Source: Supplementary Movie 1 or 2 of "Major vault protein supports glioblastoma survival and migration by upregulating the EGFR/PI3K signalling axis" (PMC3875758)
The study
Major vault protein (MVP) forms the outer shell of vaults, large ribonucleoprotein particles. The authors use H7, a human glioblastoma line from a patient that almost completely lacks MVP. They compare cells stably transfected with MVP (H7/MVP) with empty vector controls (H7/vc), testing their behaviour in culture and in mice.

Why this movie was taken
It is one of a pair, H7/MVP and H7/vc, recording undisturbed cells on culture plastic. Which line is shown here is not certain. Phase contrast, one field, no fluorescent marker. The methods describe images every 5 min at 37 °C in serum-free medium and, in some experiments, addition of EGF; whether this applies to this file is unsure. The printed clock runs from 15 April 2011, 07:59, to 19 April, about 07:17 (last digits hard to read), about 95 h. No scale bar.

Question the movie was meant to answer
How do the cells of this line move and behave over time on culture plastic, and how far do they travel?

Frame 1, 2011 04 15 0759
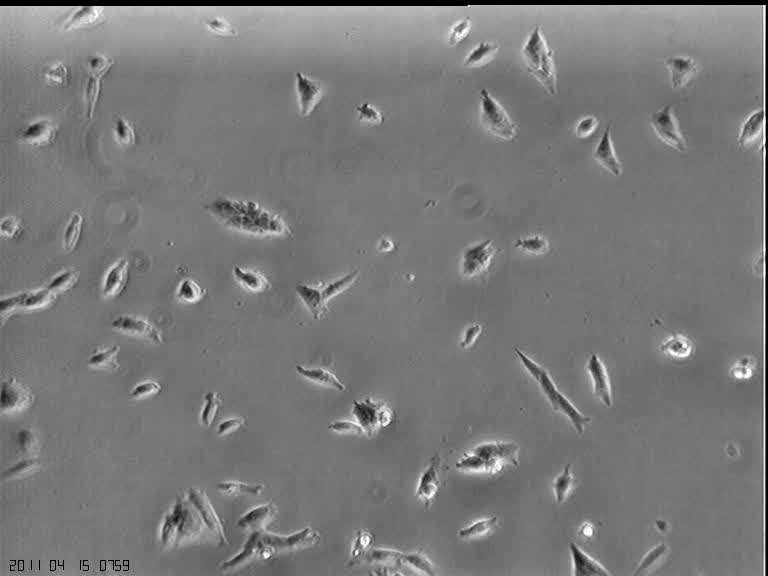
These glioblastoma cells are attached to the plastic and sparsely spread, so most can migrate as individuals with open substrate around them. Many are spindle-shaped, triangular or tapered, a polarity that implies an actin-driven protrusion anchored by integrin adhesions at one end and an actomyosin-retracted tail at the other, though a single frame cannot show which end leads. In glioma cells generally, cycles of protrusion, adhesion, contraction and release drive crawling, tuned by growth factor receptors such as EGFR signalling through PI3K and Rho-family GTPases.

The population is mixed. Small compact cells lie among long bipolar ones and a few large, broad, granular cells, perhaps polyploid or stressed. Some cells touch in small clusters, which could be recent sisters or chance contacts. A few are rounded and strongly refractile, meaning thick and weakly spread: they may be entering mitosis, loosely attached or dying, and only their later fate will tell.

MVP, the vault shell protein, is nearly absent from parental H7, and the paired movies ask whether restoring it changes movement and behaviour. Phase contrast reveals neither MVP nor which line this is. The coming four days will show how far cells travel, and whether they divide, die or cluster.

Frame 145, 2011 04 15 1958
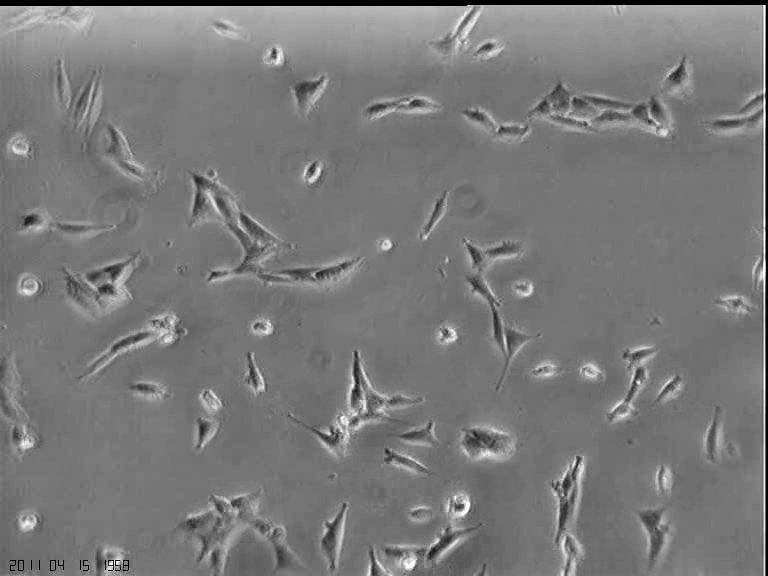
Over these 12 hours the cells crawl and reshape continuously, and many shift from scattered individuals to loose chains. In the upper right, separate cells make contact within about four hours, then join into a strand that persists and thickens to the end. Elsewhere chains are short-lived: an arched strand in the lower centre, present by 09:40, has broken by 13:00. Contact therefore does not always drive cells apart. Weak adhesions, perhaps cadherin-based, may hold them while actomyosin pulls on the links, and cells may also follow one another's tracks. Sister cells staying together could contribute.

Several bodies that look like one cell prove to be several, held end to end. A long bipolar "cell" right of centre draws out a waist and parts by about 10:20, and a spindle near the upper centre separates around 14:08 into three short cells. Two of the "large, granular cells" likewise open into elongated, linked cells.

Paired cells are therefore weak evidence of division here. One pair at right forms when two small, separate cells meet by 18:28, stay touching for about an hour and part again; another pair remains two spheres for about three hours. One small round cell stays put throughout, so it is probably dead or non-motile. The elongated cells are the movers.

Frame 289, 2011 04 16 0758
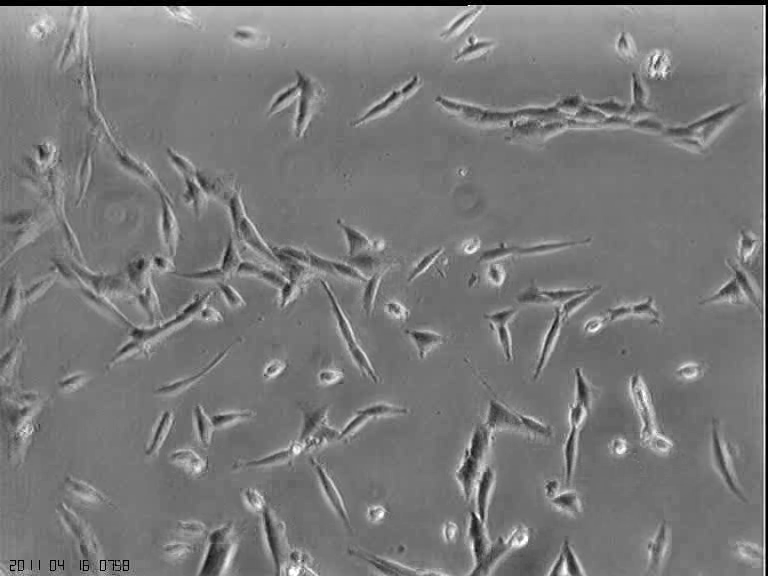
The cells are now linking into a network while some divide within it. Separate groups on the left join into long, branching strands curving around open plastic. The upper-right strand, still intact after 12 hours, gains a pair of cells at its right end. Its left end cell rounds by 03:43, is a refractile doublet by 04:58 and has flattened into the strand by 05:48, so division can lengthen a chain without breaking it for long. Elsewhere links are reversible: the central chain parts, rejoins and disperses within about six hours. Cell-cell adhesion, traction and following of neighbours or deposited matrix could all contribute, and phase contrast cannot separate them.

Right of centre, one isolated cell gives a clear division: it is a sphere by 05:23, elongates and cleaves from about 06:38, and is two attached cells, end to end, by 07:28. A sphere to its left becomes a V-shaped pair in the same time. In contrast, two cells lying end to end left of the strand round up one after the other around 05:00 to 05:50 and are again two cells by 07:53, so they detached partly without gaining a third.

Below centre, a compact granular patch spreads and becomes the body of a column as spindle cells attach and leave at its ends. It stays broad, so it may be one large cell or a tight clump; my earlier clump reading need not apply to it. The blebbed, refractile body at the upper right could be dividing or dying.

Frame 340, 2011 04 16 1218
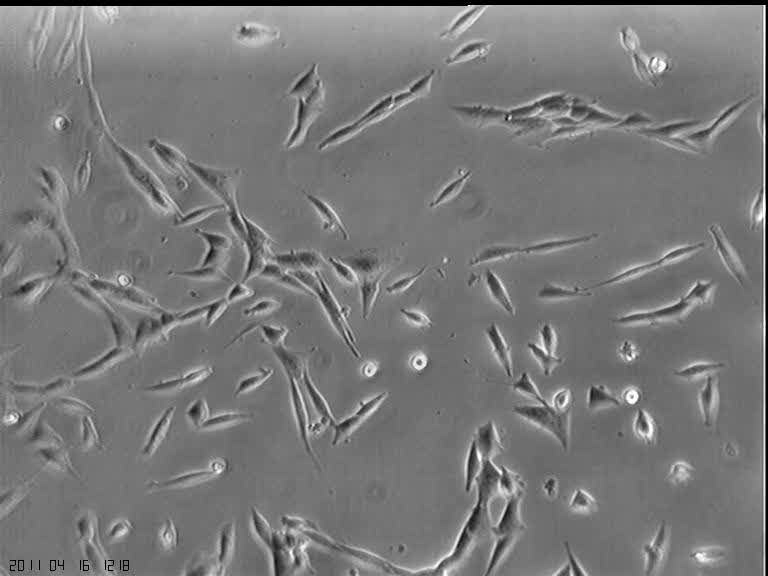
The cells keep trading partners while the network as a whole lasts, so individuals stay motile inside it. The upper-right strand extends a cell toward the neighbouring pair around 10:08; by 10:48 that cell appears to have joined the pair, making a longer chain as the strand's end draws back. Below, a thin bridge links two groups by 11:28, probably held under tension by actomyosin pulling at both ends. The broad column opens into distinct cells around a gap, which favours a tight clump over one large cell.

Rounding here does not always yield two cells. Right of centre, a spindle cell becomes a sphere by 10:41 and a refractile doublet by 11:32, which suits cytokinesis. By 12:18 two short cells lie there, but one of them is the end cell of the chain below, which pulls off its neighbours between about 11:50 and 12:03; the rounded cell therefore shows no second daughter that can be told apart. Nearby, another cell stays round for at least two hours, blebs, then flattens as one. A cell in a short chain at right also rounds by 11:50, leaving its partners. The blebbed body at upper right stays refractile throughout, making death more likely than division.

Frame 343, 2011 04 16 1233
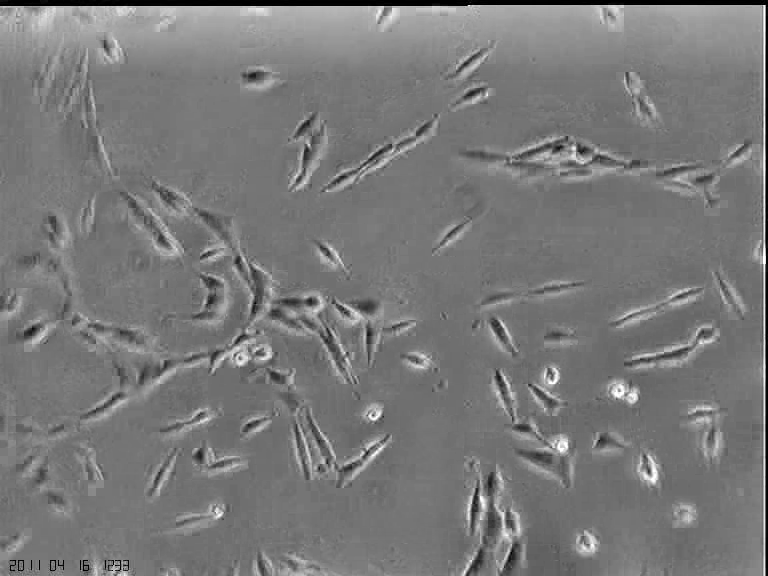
The spread cells hold their grip while many loosely attached ones are lost or moved, so this interval mostly tests adhesion. Within 15 minutes the whole population shifts by about the same amount toward the bottom edge; the field or dish moved, and this displacement must not be counted as migration. The upper-right strand and most of the network keep their arrangement, as expected if integrin adhesions and cell-cell links resist the disturbance.

Several refractile round bodies vanish from their expected places, including the blebbed one at upper right and one of the central pair. Weak attachment fits death, though mitotic cells also detach easily. Fluid flow from a medium change or EGF addition could explain both losses and new arrivals, but this is a guess.

The bright doublet at right may therefore be a displaced cell settled beside a blebbed one, not a division. A few attached cells look rounder, perhaps contracting or entering mitosis, and one tapered cell at right loses contact with a neighbouring pair.

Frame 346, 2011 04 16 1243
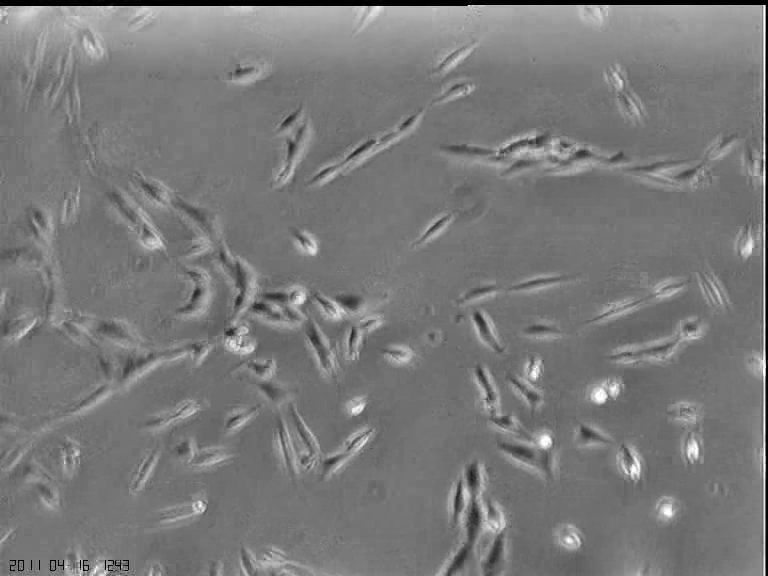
The cells remain attached with their network intact, and little true migration is visible in these 10 minutes. Nearly every cell, spread or round, shifts together toward the left and slightly upward. The field or dish has therefore moved again, and cells appearing at the right edge have probably just come into view. Focus has changed too, so the brighter halos do not show that the population is rounding up.

The right-hand round doublet and most single round cells keep their places relative to spread neighbours, so they have at least weak attachment or are lying undisturbed. This does not settle whether the doublet is dividing. The central round pair, by contrast, seems to rearrange, one cell moving above the other, as expected if it is loosely held.

Just left of the field's middle, an isolated spindle cell looks shorter and more refractile. It may be releasing adhesions and contracting through actomyosin, but defocus could contribute. Nothing here identifies a medium change or EGF response.

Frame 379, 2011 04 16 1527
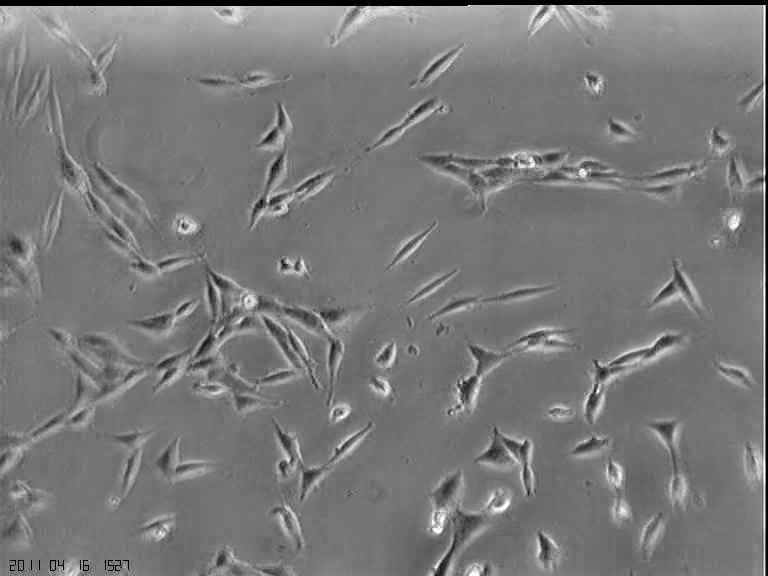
The population is dividing while it migrates, so the network grows by proliferation as well as by contact. Three rounded cells give pairs that flatten. The clearest is the isolated spindle cell, which is a sphere by 13:18, cleaves around 14:50 and is two small spreading daughters by 15:27, about an hour and a half from rounding to cleavage. The shortening I put down to contraction or defocus was thus probably its entry into mitosis. The curved cell left of the central cluster is round by 13:47 and a doublet by 14:32, and the round cell beside the lower triangular neighbours is a doublet by 13:18; both pairs spread within about an hour, presumably as integrin adhesions reform.

The right-hand doublet elongates into two attached cells by 14:47 and joins the neighbouring chain. Two bodies were already there at 12:33, so this is re-spreading of two rounded cells and needs no division; it fits a displaced cell that regained its grip.

The upper-right strand persists despite rounded cells inside it. Meanwhile a spindle cell at right travels to a neighbour and joins a new branching chain, while the long diagonal chain at upper centre parts. The grouped mitoses could reflect stimulation, but chance is equally possible.

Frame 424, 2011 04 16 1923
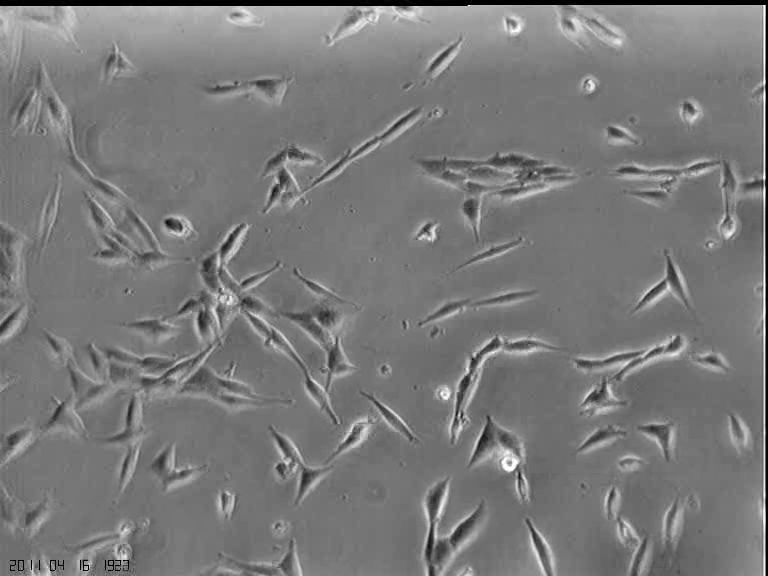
The glioblastoma cells keep dividing and pulling on their links, and the long-lived upper-right strand parts. It is still continuous around 17:54, is drawn to a thread by 18:36 and shows a gap by about 19:00. Its left part gathers into a compact bundle, while its right part links to cells near the edge. Actomyosin tension has probably exceeded the adhesion at one junction, or a linking cell migrated away. Nearby, the diagonal chain re-forms for a time as lower cells reach the pair above, and an arch joining two chains at right, made by 16:30, lasts more than two hours.

At upper centre, two touching cells round up by 16:30, are both doublets by 17:01 and flatten into a small cluster by 18:07. Similar timing would suit sister cells, though their ancestry was not followed. At lower right, a sphere cleaves around 17:12 and is two cells by 17:54, while the neighbour that rounded beside it re-flattens without dividing. A spindle below the strand's left end rounds abruptly by 17:43 and is a doublet by 18:46.

Right of the main network, another round cell divides by 16:51. Its daughters elongate by 17:22 and crawl apart, leaving a small dark body between them, probably a cell fragment or midbody remnant, and one daughter joins the network by about 18:57. Siblings need not stay together. The rounded cell by the lower triangular pair stays refractile for over three hours, suggesting mitotic delay or death.

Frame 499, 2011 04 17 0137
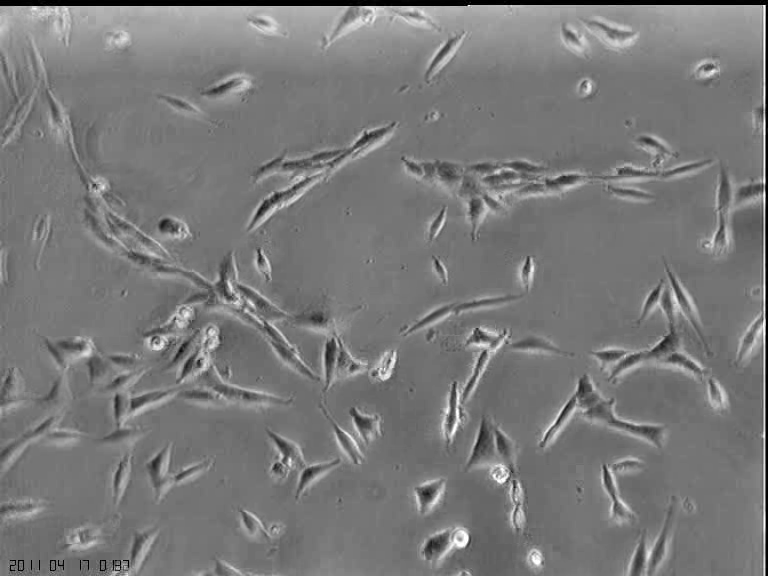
The network repairs breaks as readily as it makes them. The two halves of the upper-right strand stay apart until about 22:30, approach by 23:37 and are joined by 00:37, with a thin bridge remaining at the end. One protrusion finding its neighbour probably reforms the junction, and actomyosin tension then draws it out. At left, the long curved chain joins the central hub. The upper-centre chain also reaches the hub from 20:27 but is pulled free by 00:37, becoming two parallel bundles. On the right, small groups regroup into two branched chains, while the Y-shaped group at the bottom disperses.

One arm of the V-shaped pair at right is a sphere by 20:23 and has re-flattened by 21:23 as one cell, so it rounded without visible division. A third body appears there only after the branched chain below sends an arm up to the pair by 21:23 and that link breaks by 22:23, leaving a small refractile piece which later moves back to the chain. The neighbours thus traded a cell or fragment across a short-lived junction.

Several refractile cells left of the hub by 01:37 could be dividing or blebbing. The round cell beside the lower triangular pair has not re-spread after six more hours, making death or mitotic arrest likelier than a simple delay.

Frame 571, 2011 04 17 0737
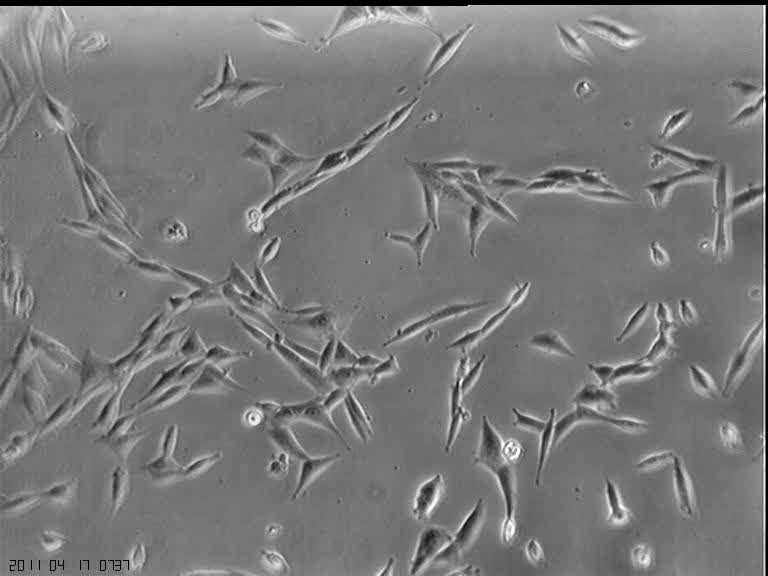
Division and rearrangement now run side by side, adding motile cells to the network. At right, the long spindle cell beside the branched group rounds up by 02:37, re-spreads as two aligned daughters by 04:37 and separates within another two hours. The group's left tip then rounds and becomes a doublet by 05:37, with its products elongating an hour later. The refractile cells left of the hub flatten by about 03:37 into a dense, roughly parallel array, making mitosis likelier than the lethal blebbing I allowed for.

Linkage stays dynamic. The upper-right strand's thin bridge parts by 03:37, contact returns around 06:37 and is lost again by 07:37, while its left end fans out, probably as cells there protrude outward. The two upper-centre bundles merge into one long chain. At right, the branched group sheds a spindle cell and aligns with the chain below.

The round cell beside the lower triangular pair still has not re-spread, further favouring arrest or death.

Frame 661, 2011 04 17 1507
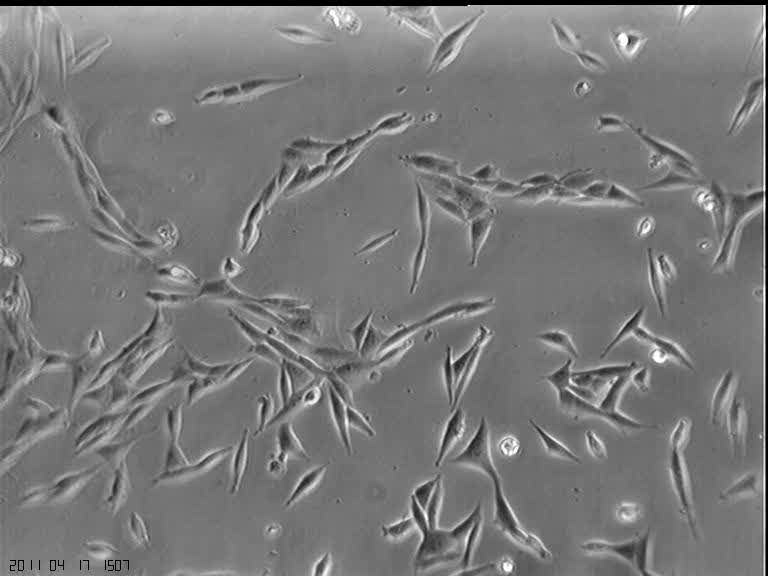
The network keeps producing cells while its branches pull apart and regroup. Left of the central cluster, a round cell becomes a doublet by 08:47 and two flattened cells by 10:07. In the far upper right, another rounds by 10:07, is a doublet by 11:27 and forms two elongated cells by 12:37. These presumed sisters remain aligned end to end at 15:07, unlike the pairs that separated earlier.

The right-hand branched group breaks its upper link by 08:07, with a refractile sphere standing at the break. Rounding probably removed adhesions that supported the chain, though traction could also part it. A second cell, in the body of the group, is a sphere by 08:37, a doublet by 10:27 and flattened cells by 11:47, so it divides in place while its neighbours stay attached around it. The group gathers into a compact loop around open plastic by 15:07, the new cells lying within it. The two spheres have different fates: the one at the old link stays bright and compact for about seven hours, suggesting arrest or death.

The left chain separates from the hub late in the interval, with refractile cells near the break. The upper-centre chain bends and its lower end approaches the hub again, while the upper-right strand persists. The round cell beside the triangular cell still does not spread.

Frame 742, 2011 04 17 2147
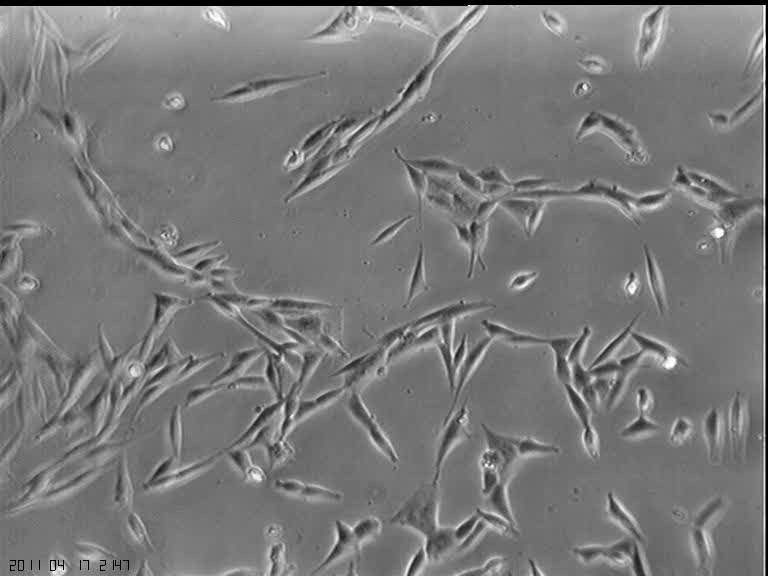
The network is now rerouting itself: chains give up one partner and take another. The upper-centre chain touches the hub from about 16:17, lets go by about 18:05 and shortens into a compact bundle. By 21:47 its other end has joined the cells above in a long strand. The quick shortening suggests actomyosin tension released when the lower junction failed. Elsewhere, the left chain reconnects to the hub, and the upper-right strand reaches the edge group by 18:27.

Division itself builds a bridge. The isolated cell left of the right-hand loop is a sphere by 17:15 and cleaves by 17:35; its two daughters elongate end to end, one touching the loop by 18:25 and the other the V-shaped pair by 18:34. By 18:44 the two span the gap and the loop closes up. Spreading daughters therefore join groups that neither had reached alone.

A cell in the central arm also divides in place: it is a sphere from about 17:25, a doublet at 18:25 and flattened by 18:54, and the arm stays connected. An isolated spindle cell below rounds by 19:14 and is two daughters, end to end, by 21:47.

The round body beside the triangular cell turns granular and ends up against or on that cell, strengthening the case for death; engulfment is possible but not shown.

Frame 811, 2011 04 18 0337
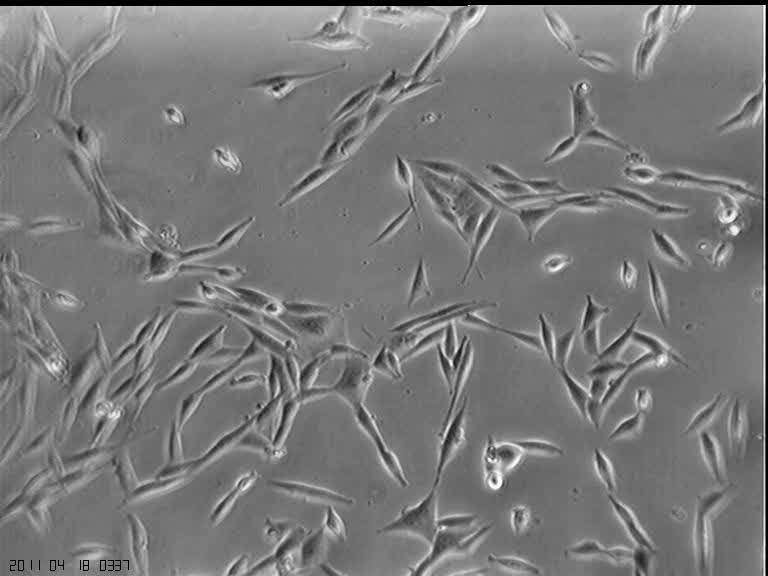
Cell rounding appears to loosen the network at one of its links. The spindle cell ending the upper-right strand is round by about 22:40, and a gap separates it from the edge group. An hour later it is back against the strand's tip, and a tight pair hangs there before detaching by 01:47 and moving away. This suits division with weakened adhesion, but the pair could include a neighbouring strand cell. In contrast, the isolated refractile cell beside the right-hand spindle becomes a sphere and elongates again with no visible sister, so it rounded without dividing.

Elsewhere, cells rewire by spreading. The V-shaped group opens into three cells joined at a centre, and a broad cell stretches between the hub and the central arm, probably anchoring several neighbours. The left chain's end fans out and separates from the hub late in the interval.

In the last hour, the triangular cell beside the granular body abruptly loses its lower extension and becomes compact and refractile. Mitosis or death is possible; engulfment remains unproven.

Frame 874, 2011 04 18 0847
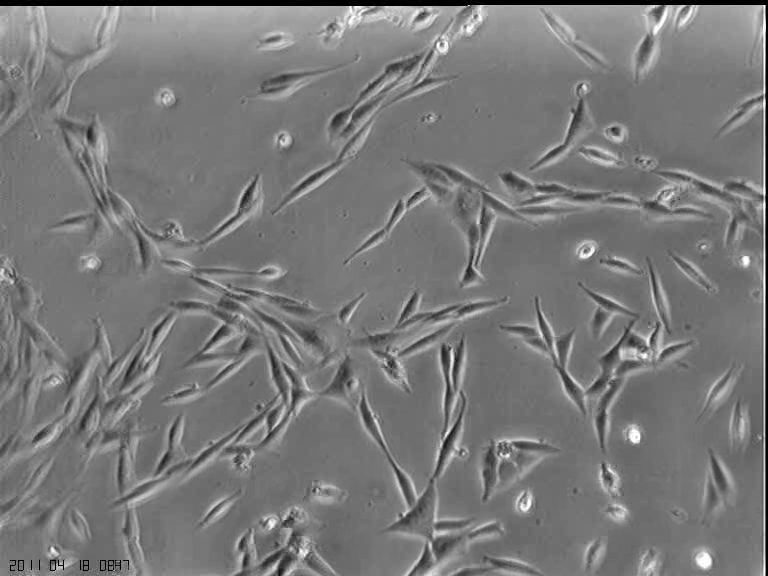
The cells beside the granular body were dividing or at least rounding alive, not dying. At 04:27 two refractile spheres stand next to that body, and they are two neighbours that rounded together, not sisters. The lower one becomes two small spheres by 04:46 while the upper stays single; by 05:37 all have given way to broad, spread cytoplasm, and by 08:47 an elongated cell and a broad one flank the body. Overlap hides whether the upper cell also cleaved. The granular body stays visible there, so engulfment remains unshown.

Division also builds a branch. Left of the broad-celled group, a spindle cell is round by 04:27, a doublet by 05:37 and two short cells by about 06:17. These line up and, by 08:47, form a chain attached to that group, so presumed sisters can lengthen the network without an earlier chance encounter.

Other links change by migration. The long cell bridging the central arm to the right-hand group thins at its central contact, loses it soon after 06:05 and shortens, probably as actomyosin retracts its tail. The hub's lower arm reaches the triangular cell below, and the upper-right strand rejoins the edge group. Below the right-hand group, one cell becomes an intensely refractile sphere by 07:57; its fate is open.

